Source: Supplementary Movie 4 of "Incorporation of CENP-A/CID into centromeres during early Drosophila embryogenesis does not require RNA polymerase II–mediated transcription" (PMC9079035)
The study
The authors inject transcription inhibitors into early Drosophila melanogaster embryos, at a stage when nuclei divide rapidly in a shared cytoplasm (a syncytium), and measure the centromere protein CID (the fly CENP-A) at centromeres over successive nuclear cycles.

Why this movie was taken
It shows an embryo injected before the end of nuclear cycle 6 with triptolide, an inhibitor of transcription initiation (10 mM stock in DMSO). A separate movie shows a DMSO-injected control. Green is CID-EGFP, marking centromeres; white/grey is the histone His2Av-mRFP, marking chromatin. Single panel, spinning disc confocal, 100x objective; stacks of 30 z-sections, 0.5 µm apart, were acquired at 25 °C. Filming starts in interphase of nuclear cycle 11. The printed clock runs from 0:00:00 to 1:50:00 (h:min:s), about one frame per minute. The printed scale bar reads 20 µm in the first frame and 5 µm in the last; the reason is not stated, so compare sizes across the movie with caution.

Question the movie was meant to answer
How do the nuclei and their centromeric CID-EGFP signals behave over time in an embryo injected with triptolide?

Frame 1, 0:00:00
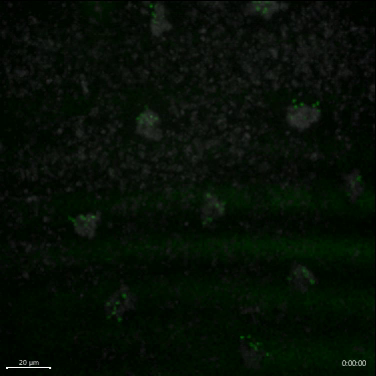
The early fly embryo is a syncytium: its nuclei share one cytoplasm and divide almost synchronously every several minutes, alternating S phase and mitosis on maternally supplied proteins. His2Av-mRFP reports their chromatin. CID-EGFP marks the centromeric nucleosomes on which kinetochores assemble. Replication shares existing CID between sister centromeres, so each cycle must add new CID to avoid dilution; in these embryos loading accompanies and depends on mitotic exit (PMC3531477). Transcription at centromeres has been proposed to help. Triptolide, which blocks initiation through the TFIIH subunit XPB, tests this: if loading needs new transcription, centromeric CID should fall over successive cycles. The drug should also block zygotic genome activation, which could disturb later development independently of centromeres.

The nuclei are labelled interphase of cycle 11, but they already look prophase-like or prometaphase-like: chromatin forms compact, angular bodies with CID spots at and beyond the edge, unlike large round interphase nuclei. The cycle label is also doubtful. The DMSO embryo, given the same starting label, makes four mitoses before its long interphase 14, one more than a cycle 11 start allows, so both films probably begin in cycle 10. Centromeres still carry detectable CID. The nuclei are sparse and somewhat uneven, as expected soon after they reach the surface.

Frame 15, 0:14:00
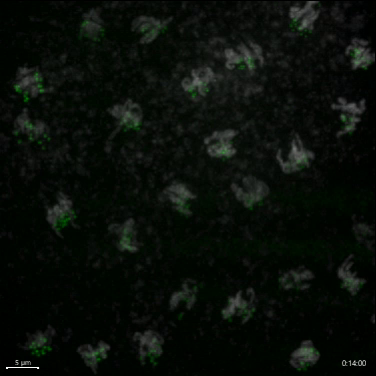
The nuclei have completed the first filmed mitosis (probably mitosis 10) and, after a short interphase, are in the second, so triptolide has not stopped the maternally driven cell cycle. Chromosomes were compact and metaphase-like by 0:02-0:03, sisters parted at 0:04, and by 0:05 telophase pairs lay with CID clusters facing outward. Nuclear number has since roughly doubled. Chromatin decondensed, with His2Av barely detectable at 0:07-0:09, as expected for expanding S-phase nuclei, and recondensed by 0:12. By 0:14 long chromosome arms stand out around central CID spots, so most nuclei are in prometaphase or metaphase.

CID formed bright, compact polar clusters after mitosis, then resolved into separate spots, and is now more dispersed and dimmer. Loading at mitotic exit could contribute to the bright phase, but centromere clustering alone would concentrate the signal. The later dimming fits dispersal and sharing of CID between replicated sisters, and the DMSO embryo dims in the same way, so it is not evidence of failed loading; the useful comparison is the same phase in successive cycles.

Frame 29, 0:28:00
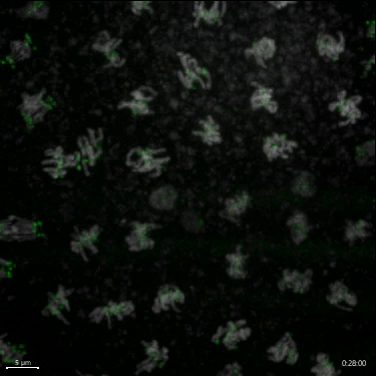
The nuclei completed the second filmed mitosis, passed through a short interphase and have entered the third (probably mitosis 12). Sisters began parting at 0:15 and were in telophase by 0:17. Chromatin was diffuse at 0:19-0:23 and condensing by 0:25; most nuclei now show distinct chromosome arms around central CID spots, while those at one edge are already in anaphase, as a mitotic wave would produce. Anaphase to anaphase took roughly 13-14 minutes, against about 16 for the corresponding cycle of the DMSO embryo, so the lengthening of cycles is nearly intact and no brake has clearly been lost.

CID again brightened into polar clusters at mitotic exit and dispersed before division. The telophase clusters held about 95% of the CID signal per nucleus seen after the previous mitosis, where no loading would have left about half. Spots on prometaphase chromosomes are no weaker than at 0:14, and anaphase centromeres remain clearly labelled, so centromere function evidently persists. A few smooth, round nuclei remain uncondensed, perhaps delayed or damaged.

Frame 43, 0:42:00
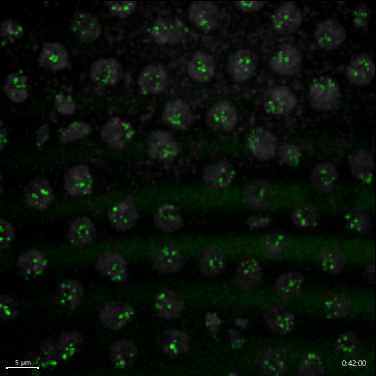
The nuclei have finished their third filmed mitosis and returned to interphase, still carrying strong centromeric CID. At 0:30 most were in anaphase, with CID leading toward the poles, so kinetochores still pull chromosomes. In some, chromatin strands joined the separating sets, and later-dividing nuclei were still in prometaphase or metaphase. By 0:32-0:33 CID had gathered into bright polar clusters, which opened into separate spots as nuclei rounded and expanded; His2Av then slowly regained intensity.

Two rounds after the first filmed division, the telophase clusters at 0:32 held about 80% of the original CID signal per nucleus. Without loading only a quarter would remain. The DMSO embryo drops by the same fifth over the same rounds, so loading continues about normally and probably uses maternal products without much new transcription.

Several small, misshapen or touching nuclei now lie among the round ones, probably products of missegregation. Under-replicated or entangled DNA could explain both these and the bridges, but the DMSO embryo also shows a few joined sister sets in its second filmed division, so some errors may come with injection or imaging.

About 57 nuclei are in view, close to the 50 of interphase 13 in the buffer-injected embryo and far below its 97 in interphase 14. This is therefore probably interphase 13, from which normal embryos divide once more.

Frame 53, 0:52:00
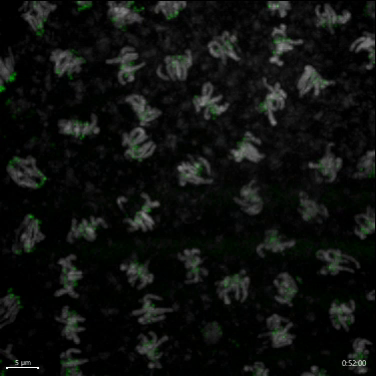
The nuclei have entered a synchronous fourth filmed mitosis, probably mitosis 13. It is not an extra division caused by triptolide: the DMSO embryo makes its own fourth filmed mitosis at about 0:57-1:00 and only then settles into its long interphase. The density just before it also matched interphase 13.

Condensation started along one edge by 0:47 and spread inward as a wave. Most chromosomes are now in prometaphase or metaphase, while the edge nuclei are already in anaphase, the first of them since 0:51. This cycle lasted about 23-24 minutes, clearly longer than the last and only three minutes or so shorter than the DMSO embryo's 27. The normal lengthening of late syncytial cycles has thus largely survived the drug, perhaps through depletion of maternal factors or checkpoint signalling.

CID again spread and dimmed as chromosomes condensed, yet it leads both separating sets, so kinetochores probably still capture microtubules. Single spots on metaphase chromosomes are as bright as in earlier divisions, which argues against gradual loss.

Several small nuclei faded before mitosis, possibly sinking inward or degenerating; another stays uncondensed.

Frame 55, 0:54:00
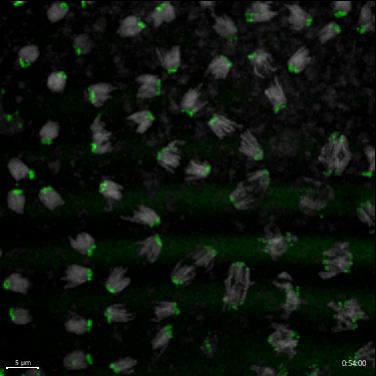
The nuclei are completing mitosis 13: anaphase, already under way along one edge, crosses almost the whole field within two minutes, probably as a wave of APC/C activation degrades cyclin B and securin. Nuclei first in line are already compacting into telophase masses, those behind them are V-shaped anaphase sets, and the last are only parting their sisters.

CID leads nearly every set, so kinetochores still attach to spindles and pull. Its spots look brighter than at metaphase, even in the latest nuclei, where sisters have barely separated and polar clustering is incomplete. In other work, CID loading in these embryos occurs during exit from mitosis (PMC3531477), so fresh incorporation from maternal stores is plausible; tighter grouping or focus could also contribute.

Sets that separated first do so without obvious bridges, but the last to divide are still linked by their arms, so the fidelity of this division is not yet known. The small uncondensed nucleus has shrunk without forming anaphase sets, suggesting that it is failing, yet it still carries CID.

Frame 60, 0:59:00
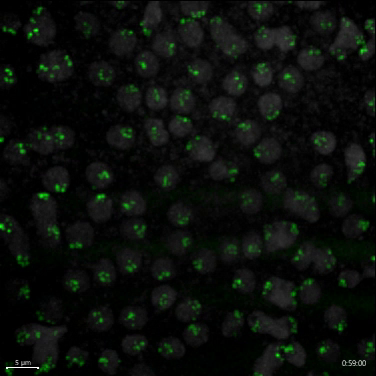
The nuclei have left mitosis 13 and entered interphase 14, still in near synchrony. Telophase masses at 0:55 became rounder by 0:56-0:57, then swelled as His2Av dimmed, consistent with chromatin decondensing inside reformed envelopes. CID opened from compact polar caps into separate spots on one side of each nucleus. Three rounds after the first filmed division, the caps held about three quarters of the original CID signal per nucleus, where a halt in loading would leave about an eighth. The DMSO embryo falls to the same three quarters, so the small decline is not attributable to triptolide.

Several of the last nuclei to divide stayed joined by thick chromatin at 0:55 and have since relaxed into dumbbells or broad single nuclei with CID at opposite ends. Kinetochores evidently pulled the centromeres apart while the arms failed to part, pointing to under-replicated or entangled DNA rather than loss of CID. Such nuclei probably retain both sisters' genomes. The DMSO embryo shows no such dumbbells after its matching division, whereas the α-amanitin embryo shows similar bridged and enlarged nuclei after its mitosis 13, so blocking transcription probably contributes. Larger multi-spot and three-lobed nuclei near the edges may have similar origins or reflect neighbouring nuclei fusing, but their histories are not fully in view.

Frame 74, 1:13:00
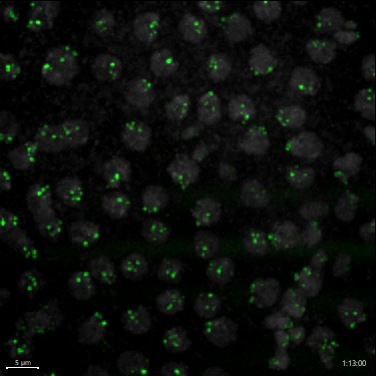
The embryo has stayed in interphase 14 for about 17 minutes since mitosis 13, and is culling nuclei as the others grow. The survivors have enlarged, with slightly coarser chromatin, but none shows clear condensation. A normal embryo pauses in this interphase, but this wait is still shorter than the previous cycle, so it does not yet show that the cycle has stopped.

Several small nuclei shrank and lost both His2Av and CID over successive minutes, and the surface is now roughly a fifth more thinly populated. In other work, Chk2 inactivates centrosomes of damaged nuclei, which then drop into the yolk. That nuclear fallout probably explains these losses after the faulty divisions, though degeneration in place is possible. Removal is incomplete: a dumbbell nucleus persists along one edge, and small nuclei crowd together near another.

CID remains polar in most survivors, often as fewer, tighter foci. Without an intervening mitosis, centromere clustering explains these better than fresh loading. Their persistence indicates that CID already incorporated is stably retained. The dim nuclei are leaving or failing whole, so their fading is not selective CID loss.

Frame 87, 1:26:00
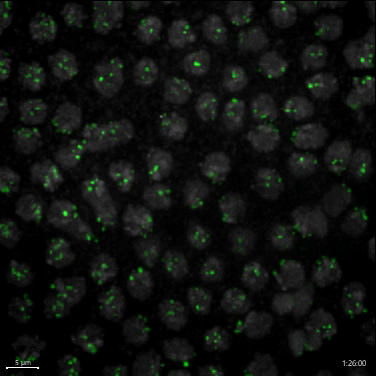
The embryo remains in cycle 14 for most of this interval and may now be approaching another mitosis. By 1:26 chromatin has become patchier, especially in nuclei along the side where many nuclei have moved inward. Their CID has opened from a few tight foci into more numerous, smaller, dimmer spots. A similar change preceded earlier divisions, so early prophase is plausible, but no chromosome arms or metaphase plates are clear. About 33 minutes have passed since anaphase 13. The DMSO embryo stays in interphase at this stage, so a mitosis now would be the extra one expected if zygotic products are needed to stop the cycle: in other work, genome activation triggers destruction of the Cdk1 activator Cdc25/Twine early in interphase 14 (PMC7162543).

The surface looks fuller without any visible division. Between 1:19 and 1:23 nuclei on one side moved about 5 µm while those ahead hardly moved, closing gaps and bringing new neighbours into view, probably through cortical flow or contraction.

Culling continues: small faint nuclei disappear by about 1:20, and the crowded small group becomes fewer, broader bodies, through fusion or sinking. Dumbbell nuclei persist with CID at both ends. Bright foci elsewhere argue that the dimming is unclustering, not general CID loss.

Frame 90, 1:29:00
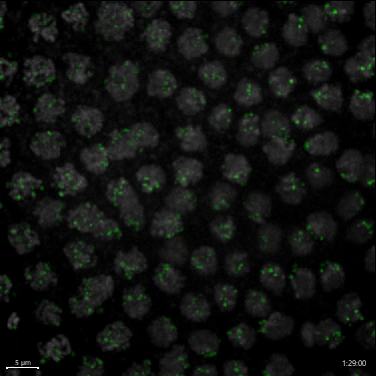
The embryo is entering an extra mitosis, mitosis 14, confirming the early prophase suspected at 1:26. A DMSO-injected embryo stays in interphase throughout the corresponding period, whereas the α-amanitin embryo also enters a mitosis 14 roughly 40 minutes after mitosis 13. Transcription is therefore probably needed to hold Cdk1 inactive here. Nuclei along the side that led mitosis 13 now contain distinct chromatin threads and clumps with irregular outlines, while those on the opposite side remain smoother with polar CID. Cdk1 activation is probably spreading as a wave again, about 35 minutes after anaphase 13.

As condensation advances, the few bright CID foci break up within about three minutes into many small, dim spots, even in nuclei that stay in view throughout. Such rapid change fits centromeres unclustering as chromosomes individualize. CID is faint in the most condensed nuclei, so lower levels remain possible.

The dumbbell nuclei are also condensing, and in one, CID spots spread from the ends into the body; failed separation has not prevented re-entry into mitosis. A small compact chromatin mass at the leading edge could be a failing nucleus or a more advanced mitotic figure.

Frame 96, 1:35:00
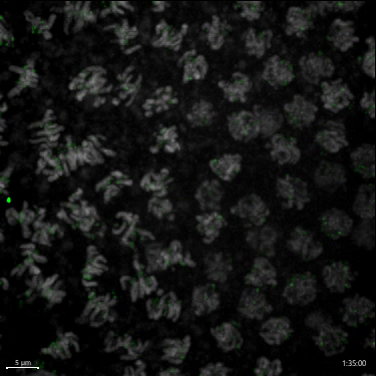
The embryo has carried mitosis 14 across most of the field, but more gradually than mitosis 13. Leading nuclei had distinct chromosomes by 1:30 and are now in prometaphase or ragged metaphase, with long, separately resolved arms; those farthest away are only now showing prophase threads. No clear anaphase is visible, although some leading nuclei have had individualized chromosomes for about five minutes. Weaker Cdk1 activation could slow the wave, while a spindle checkpoint response to poorly attached chromosomes could delay anaphase.

The dumbbell nuclei condense into broad, crowded chromosome masses, supporting the idea that they kept both sister genomes. Such sets probably face crowded or multipolar spindles, though spindles are unlabelled.

CID has faded from prominent interphase foci to faint specks among the arms across the field. Condensing nuclei lose bright foci in this way in every division, including those of the DMSO embryo, so unclustering explains most of it. The specks are only slightly weaker than on earlier metaphase chromosomes, leaving room for at most a modest loss, bleaching or depth effect. Anaphase will show whether CID still leads the chromosomes.

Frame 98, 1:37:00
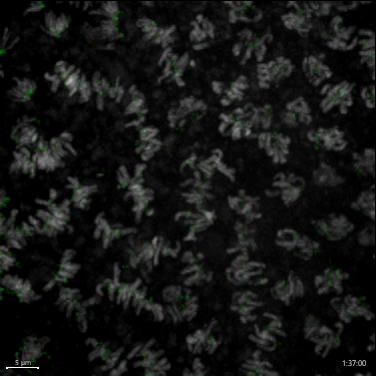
The first nuclei have entered anaphase of mitosis 14, answering the question left at 1:35: CID still leads. At 1:36, in one corner of the leading edge, chromosome sets fan out with CID gathered at the apex and arms trailing, and more look like this by 1:37. Kinetochores in these nuclei therefore probably still bind microtubules and pull. CID stands out there while remaining faint on unseparated chromosomes, as expected from regrouping, possibly with fresh anaphase loading.

About 45 minutes separate anaphases 13 and 14, nearly double the previous cycle and much like the 46 minutes of the α-amanitin embryo. Several leading nuclei remain in ragged prometaphase or metaphase after about six minutes, consistent with a checkpoint delay but not proof of one. Across the field, prophase nuclei have mostly become individualized chromosomes, leaving only a few smooth ones at the trailing edge.

Neighbouring chromosome sets have drawn together into continuous, crowded bands, some with small chromatin pieces lying apart. Adjacent spindles are probably interacting or fusing, risking missegregation.

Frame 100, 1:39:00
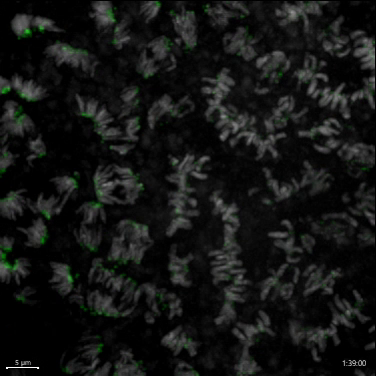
Anaphase 14 has spread from the leading edge to roughly the middle of the field, so the delay among leading nuclei was temporary rather than an arrest. Ragged figures there separated within two minutes, while central nuclei have moved on to metaphase and trailing ones remain in prometaphase. Mitosis 13 crossed almost the whole field in similar time, so this wave is slower, perhaps because Cdk1 and then APC/C activation are weaker.

CID leads these sets in bright polar rows, yet stays faint on metaphase plates. Kinetochores therefore still pull; regrouping and possibly anaphase loading explain the brightening.

Central chromosome sets have aligned end to end into long, continuous plates, and one unusually broad anaphase has extended CID rows on both sides. This supports the suspected joining of neighbouring spindles. The α-amanitin embryo forms similar joined plates in its mitosis 14, so they go with the lack of transcription rather than with triptolide alone. In other work, membrane furrows keep neighbouring metaphase spindles from colliding (PMC10153138); furrow failure here is a guess. Several separating sets remain linked by arms, including one around a hollow centre; these may be arms still parting or true bridges, which telophase should distinguish.

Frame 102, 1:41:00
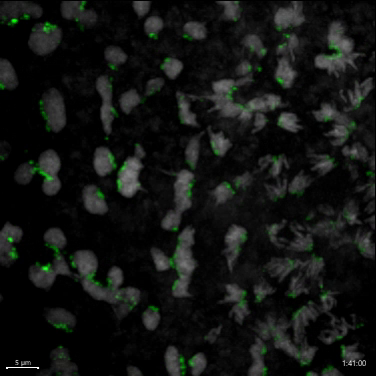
Anaphase 14 has reached the trailing side, about five minutes after it began, while the leading nuclei have left mitosis. The central plates began separating at 1:40 and are compact telophase masses by 1:41. Fanned arms at the leading side have merged into smooth, rounding nuclei, as expected once Cdk1 falls and envelopes reform.

The joined plates have passed their fault on to their products. One long plate split lengthwise into two elongated masses with CID along their outward faces, so kinetochores pulled the whole row apart, but the neighbouring sets were packaged together. Elsewhere, sets in twos and threes converge with CID between them, some already touching. They probably moved to a shared pole, as in multipolar or fused spindles, though centrosomes are unlabelled.

The set around a hollow centre separated, so its links were mainly parting arms; thin chromatin threads on other masses suggest true bridges. CID caps are bright again, arguing against its exhaustion, although clustering and abnormal chromosome content prevent comparison per centromere.

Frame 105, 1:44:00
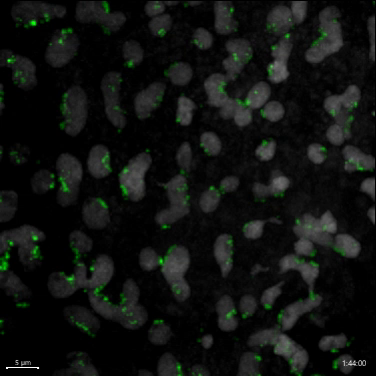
The embryo has completed the extra mitosis 14 and entered interphase 15, rebuilding its nuclei around whatever chromatin each spindle delivered. Trailing anaphase fans had compacted by 1:43 and are mostly smooth by 1:44, though the 1:42 image repeats 1:41, so their exact speed is lost. Leading nuclei are larger with dimmer His2Av, as expected while chromatin decondenses.

Chromosome sets that converged on shared poles have become bent or lobed bodies with CID along their inner faces. Envelopes probably reformed around neighbouring sets together, making polyploid nuclei; isolated sets rounded into single ones. Most chromatin threads have retracted or broken, but a few tails and a small irregular fragment persist, fitting missegregation.

CID caps are opening into separate spots, still clear after five filmed divisions. With no loading, each centromere would retain only about 3% of its starting CID, so substantial loading very probably continued without new transcription. Pooled centromeres still hide any partial deficit in this last cycle.

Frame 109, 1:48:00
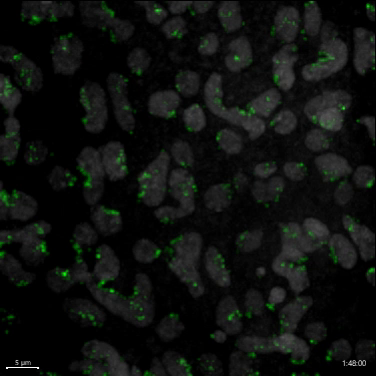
The embryo is settling into interphase 15, and its abnormal chromatin masses are being sealed into equally abnormal nuclei. Trailing nuclei swell and their His2Av dims to nearly match the leading ones, as expected when chromatin decondenses and nuclear import resumes.

Converged sets have mostly smoothed into curved, bilobed or tubular bodies, which supports shared envelopes and polyploidy, though some overlaps may be nuclei stacked in depth. A long chromatin tail on one nucleus shortened and was gone by about 1:47, so it was drawn in rather than left as a lasting bridge. The irregular fragment rounded into a tiny compact body without clear CID, probably a micronucleus built around chromosome pieces lacking a centromere. Other small bodies do have CID beside them, so they probably hold whole chromosomes.

CID spots keep spreading along one face of each nucleus, or along the inner curve of bent ones. They remain distinct, so CID is stably retained; this spreading itself says nothing about new loading.

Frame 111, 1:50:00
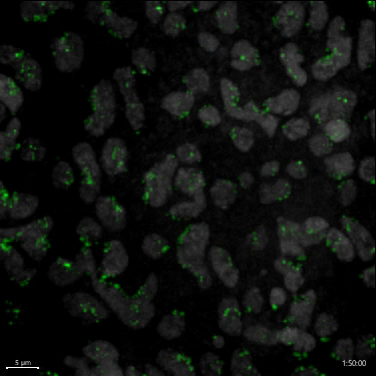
The embryo ends the movie still in interphase 15, with chromatin diffuse and no sign of condensation. Nuclei in the middle shift by about one micrometre relative to those along one side, probably through cortical flow, and this movement tests which bodies are truly joined. A brighter round nucleus slides partly off a larger one, and a branched mass begins to open between its upper and lower parts, so some apparent fusions are stacked or touching nuclei. Others, including the large V-shaped body, stay continuous and are probably polyploid.

The tiny micronucleus without clear CID shrinks and nearly vanishes, by leaving focus or degenerating, while a larger small body keeps its CID.

Elsewhere CID remains in distinct, mostly one-sided spots. Overall, triptolide left centromeres labelled and able to lead chromosomes through five filmed mitoses, of which only the last lacks a counterpart in the DMSO embryo. Substantial CID loading therefore probably needs little new transcription, whereas the pause in cycle 14 and orderly nuclear division do appear to need it. Over the first four divisions CID per nucleus fell by about a quarter in both embryos; after the disordered fifth it cannot be compared.

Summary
Early fly nuclei share one cytoplasm and divide on maternal proteins. Replication splits existing CID between sister centromeres, so each cycle must add more. In this triptolide-injected embryo, anaphases came at about 0:04, 0:15, 0:28-0:30, 0:51-0:54 and 1:36-1:41. The description starts the film in cycle 11, but the DMSO embryo with the same label also makes four mitoses before its long interphase 14. By that match and by nuclear density, the first four are probably mitoses 10-13 and only the fifth is extra. It happened where normal embryos pause, probably because the transcription-dependent brake on Cdk1 was missing. Some sister sets stayed joined after mitosis 13; small nuclei then disappeared during interphase 14 while dumbbell nuclei persisted. In the extra mitosis, neighbouring chromosome sets formed joined plates (1:39), leaving elongated, lobed and probably polyploid nuclei in interphase 15 (1:50). In each cycle CID dimmed as chromosomes condensed and brightened as anaphase grouped centromeres, possibly with fresh loading. It led chromosomes even in the last anaphase, so centromeres probably kept working kinetochores, supplied largely by maternal products.

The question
Nuclei keep dividing, make one extra division and become increasingly abnormal, while their centromeres keep clear CID-EGFP. Comparing telophase clusters one to two minutes after anaphase, CID per nucleus stays at about 95%, 82% and 74% of its first value after the second, third and fourth divisions. Without loading it would be 50%, 25% and 12%. The DMSO embryo also falls to about 74%, so the decline is not specific to triptolide. Loading therefore continues at close to the control rate through mitosis 13. This rests on one embryo each, on projected display intensities; bleaching, depth and small differences remain open. After the extra mitosis, pooled centromeres and abnormal chromosome content prevent comparison. The movie does not measure transcription; the extra mitosis, also seen with α-amanitin, suggests an effective block.

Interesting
Cycles lengthen almost normally until the missed pause: anaphases fall about 11, 14, 24 and 45 minutes apart, against 12, 16 and 27 and then a long arrest with DMSO. Depletion of maternal factors or Chk1 signalling could slow cycles without new transcription, while the stop in cycle 14 needs it. The lengthening is clear, its cause uncertain. Cdk1 and Chk1 sensors, or *chk1* mutants with triptolide, would test it.

Mitosis 14 chromosomes form long shared plates (1:39), as they do with α-amanitin. Missing zygotic products needed for furrows or cellularization could let spindles fuse, and earlier faulty divisions could contribute. I am confident of the joined plates, less of spindle fusion. Imaging tubulin, centrosomes and membranes would show it; trapping fallout nuclei or counting DNA by FISH would test ploidy.

During interphase 14, CID gathers into fewer, brighter foci, then disperses in individual nuclei within about three minutes before mitosis (1:26-1:29). Foci also brighten in interphase 14 of the buffer, DMSO and α-amanitin embryos, so this may be chromocentre-like clustering that develops with time rather than transcription, released by condensation. I am moderately confident of clustering. Satellite FISH with HP1, and counting total CID per nucleus, would separate it from loading.

